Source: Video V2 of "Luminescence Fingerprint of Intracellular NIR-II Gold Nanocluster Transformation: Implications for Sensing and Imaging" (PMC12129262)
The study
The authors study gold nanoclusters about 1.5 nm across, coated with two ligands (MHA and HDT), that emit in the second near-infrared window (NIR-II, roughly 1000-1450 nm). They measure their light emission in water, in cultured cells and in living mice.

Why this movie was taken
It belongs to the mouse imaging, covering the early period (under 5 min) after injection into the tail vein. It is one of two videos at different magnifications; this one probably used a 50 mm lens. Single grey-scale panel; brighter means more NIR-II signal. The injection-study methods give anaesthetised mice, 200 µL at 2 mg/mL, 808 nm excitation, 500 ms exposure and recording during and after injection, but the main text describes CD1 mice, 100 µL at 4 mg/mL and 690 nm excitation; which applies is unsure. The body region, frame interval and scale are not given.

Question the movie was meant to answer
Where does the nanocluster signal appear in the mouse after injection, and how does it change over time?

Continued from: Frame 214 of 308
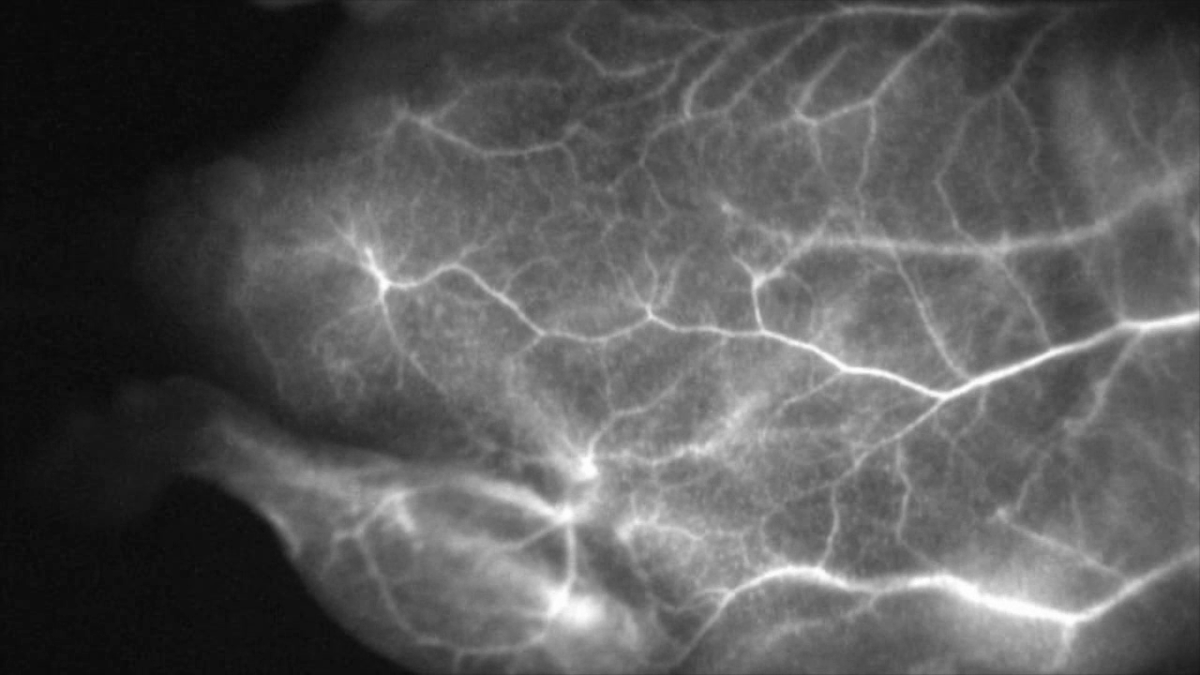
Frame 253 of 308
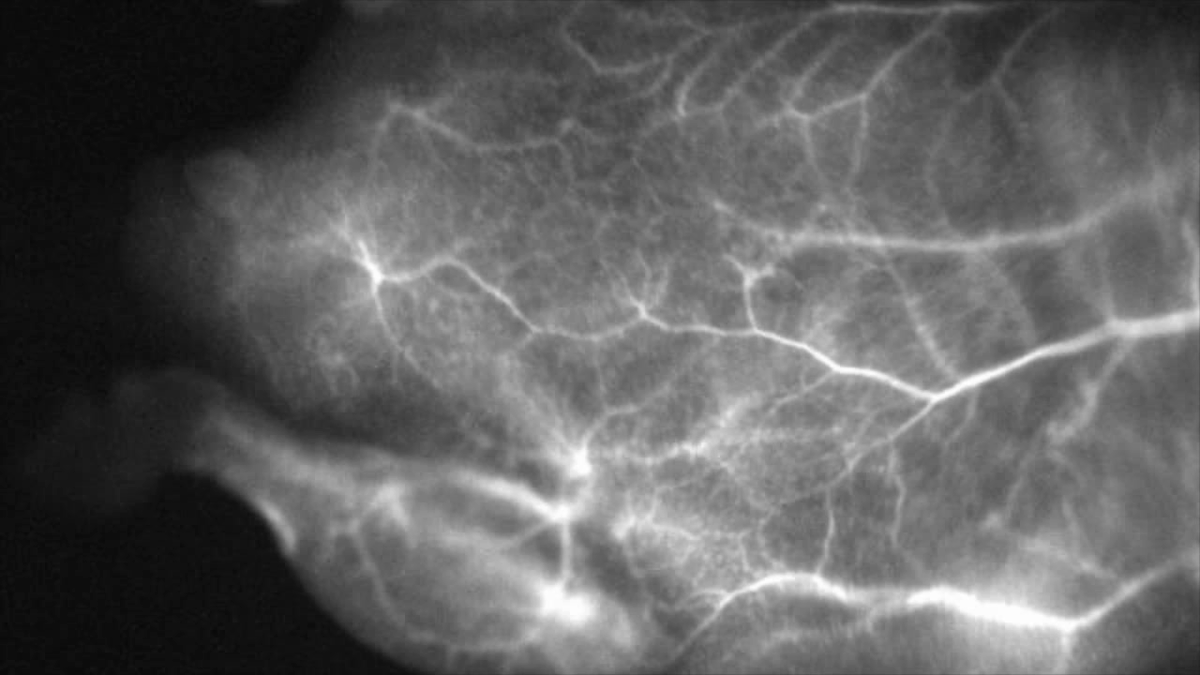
Nanocluster signal keeps building in the skin between the vessels. The blush over the rump and both flanks brightens by roughly a tenth, while the thinner veins crossing it gain less and stand out less clearly. Display gain alone should not change that ratio, so label is probably still entering slowly perfused capillaries or leaking into skin tissue. The largest trunks sit at the display ceiling, so their steady brightness cannot show whether the blood concentration is holding or falling. Veins, capillary speckle and hindlimb vessels all stay labelled, with no new filling wave and no deep organ clearly gaining more than the skin.

In the lateral trunk, the stretch that had already thinned looks like a gap early on, then partly refills and thins again, while the vein on both sides stays bright. Washout would be unlikely to spare both neighbours or to reverse, so this stretch is probably being compressed or carried deeper as the flank moves. The adjacent glow persists with little further growth.

The fine cross-links farther forward blur, recover and blur again with small body displacements, probably during breaths, so their present faintness is not drainage. The plexus beside the hindlimb looks slightly crisper, more likely through focus than capillary recruitment.

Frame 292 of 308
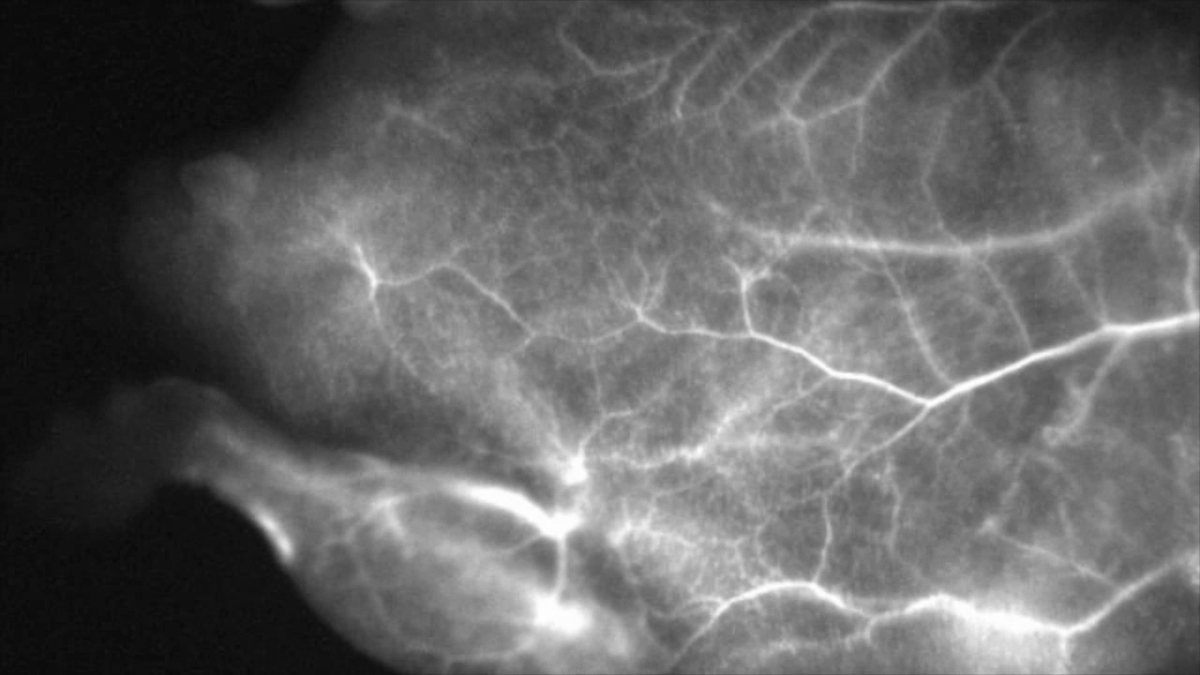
Small skin veins now lose signal while the skin between them still gains a little. The rump path, a vein on the opposite flank and one near the lateral trunk each dim by about 8 to 17%, as the surrounding blush rises by a few per cent. Opposite changes argue against display gain, and such separated sites argue against narrowing of one vessel. Skin speckle stays nearly as sharp, so focus explains only part. Label is probably leaving the blood for tissue, although a general narrowing of small skin veins is also possible. No deep organ clearly gains more than the skin.

The hindlimb behaves differently. The vessel along its rump-facing margin brightens and broadens mainly in the first half of the interval, regaining brightness it had lost earlier, and the streak at the limb's outer edge strengthens throughout. The limb shifts slightly against the trunk, so these vessels, probably veins, may lie closer to the surface or hold more blood. The neighbouring node is already at the display ceiling and cannot help to decide.

The lateral trunk's gap closes and reopens, supporting reversible compression or displacement rather than washout. The glow beneath this trunk grows by about a fifth, perhaps as deeper tissue rolls toward the surface, though local uptake is not excluded.

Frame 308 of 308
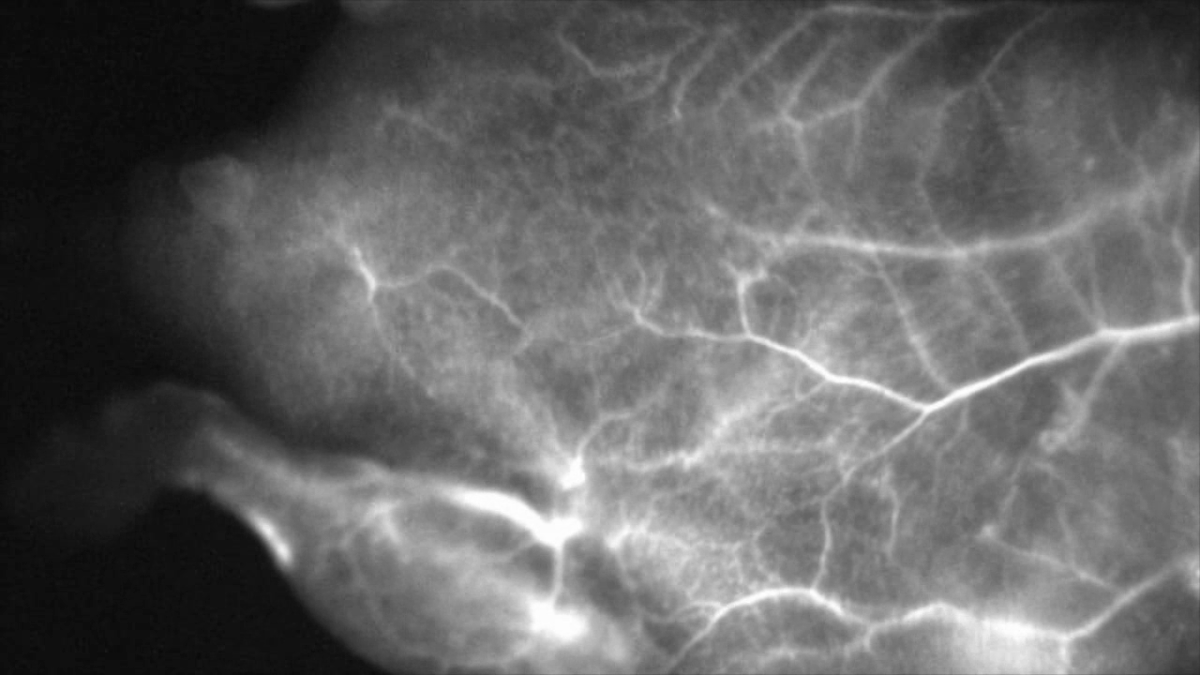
The blush between the vessels levels off as the movie ends, and the thin veins remain faint against it. The same veins, capillary speckle and hindlimb vessels stay labelled, with no new filling wave and no organ clearly gaining signal. The hindlimb's margin vessel keeps its brightness and width, so its earlier gain was not a brief pulse, though higher blood volume and limb rotation remain indistinguishable. The lateral trunk's gap is visible again.

The forward trunk shifts slightly and its fine cross-links blur, sharpen and blur again, probably with breathing, so the faint links in the last frame are not evidence of drainage. The thin connection across the rump is also less distinct, in part for the same reason.

The clusters therefore begin as a blood-vessel label but do not stay a purely vascular one. Since the trunk came to rest in view, skin blush has risen by about a quarter while thin veins have lost contrast, and the study's companion whole-body recording shows skin gaining as the trunk vein fades. Slow escape into tissue, with falling blood concentration, is the likeliest cause. In other work, small gold clusters light the bladder within about 3 min (PMC9509333), and a 1.8 nm cluster leaves the blood with a distribution half-life near 15 min (PMC10695915). Here the route of clearance remains untested.

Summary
The mouse's circulation carries a tail-vein bolus through the heart and lungs and distributes it to the organs and skin. Times are frame numbers, because the interval is unknown; every sixth frame is a repeat, so 500 ms exposures would make the movie at least about 2 min long. Through frame 17 the mouse showed no detectable label. At frame 18 nanoclusters appeared in tail streaks, probably veins. By frame 40 the tail base, a deep flank structure and fine branching skin trees, probably arteries, had filled, at least 3 s (flank) and 7 s (skin) after the tail on that assumption. By frame 76 a speckled blush, probably loaded capillary beds, had spread through the skin, both hindlimbs had appeared, and a second, differently laid out tree of smoother vessels was emerging. By frame 115 these vessels dominated, converging on forward trunks as veins should. The flank structure dimmed from about frame 44 to 76, held until about 150, then faded to a trace by 214. From frame 135 to about 290 the skin blush rose by about a quarter, while thin veins lost contrast and, after about 265, signal. Label distribution was therefore still changing.

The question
The movie answers this partly. Nanocluster signal appears first in the tail (frame 18), then in deep tissue and skin arteries (by 40), then as a capillary blush (by 76), then in collecting veins (by 115). Afterwards the skin between the vessels keeps gaining signal relative to the veins. The companion whole-body recording shows the same trend, with the trunk vein fading, so label is probably leaving the blood for skin tissue or slow capillaries. No deep organ in this field clearly accumulates label; in the companion, a persistent bright glow, probably liver, lies in the forward trunk. Renal or hepatic clearance and blood half-life remain unanswered: organs are unidentified, the body slides, the lighting is uneven, the main trunks reach the display ceiling, and time is uncertain. Tail clearance is unresolved here, because the tail darkened as it slid out of the well-lit field.

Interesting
1. Skin blush and thin veins part company: from frame 253 to 292 the blush gains a few per cent while separated thin veins lose about 8 to 17%. It could be leakage of clusters into tissue or a general narrowing of skin veins. Confidence is high for the falling ratio, moderate for leakage. Test: repeat with a large label that stays in vessels, fix the body, record unsaturated data and measure gold in timed blood and skin samples.

2. The hindlimb's margin vessel brightens and broadens mainly between frames 253 and 275 while thin trunk veins do not. It may be a vein pooling blood or moving nearer the surface, since the limb shifts against the trunk and the vessel had been bright before. Confidence is moderate for the gain, low for the cause. Test: rotate the limb deliberately and compare with Doppler flow.

3. The deep flank structure fills early, holds its brightness for a long stretch and then fades while changing shape. It could be an organ with a large blood volume or gut moving deeper. Confidence is moderate for the fading, low for identity. Test: gated, depth-resolved imaging such as photoacoustics, then dissection and gold measurement at matched times.

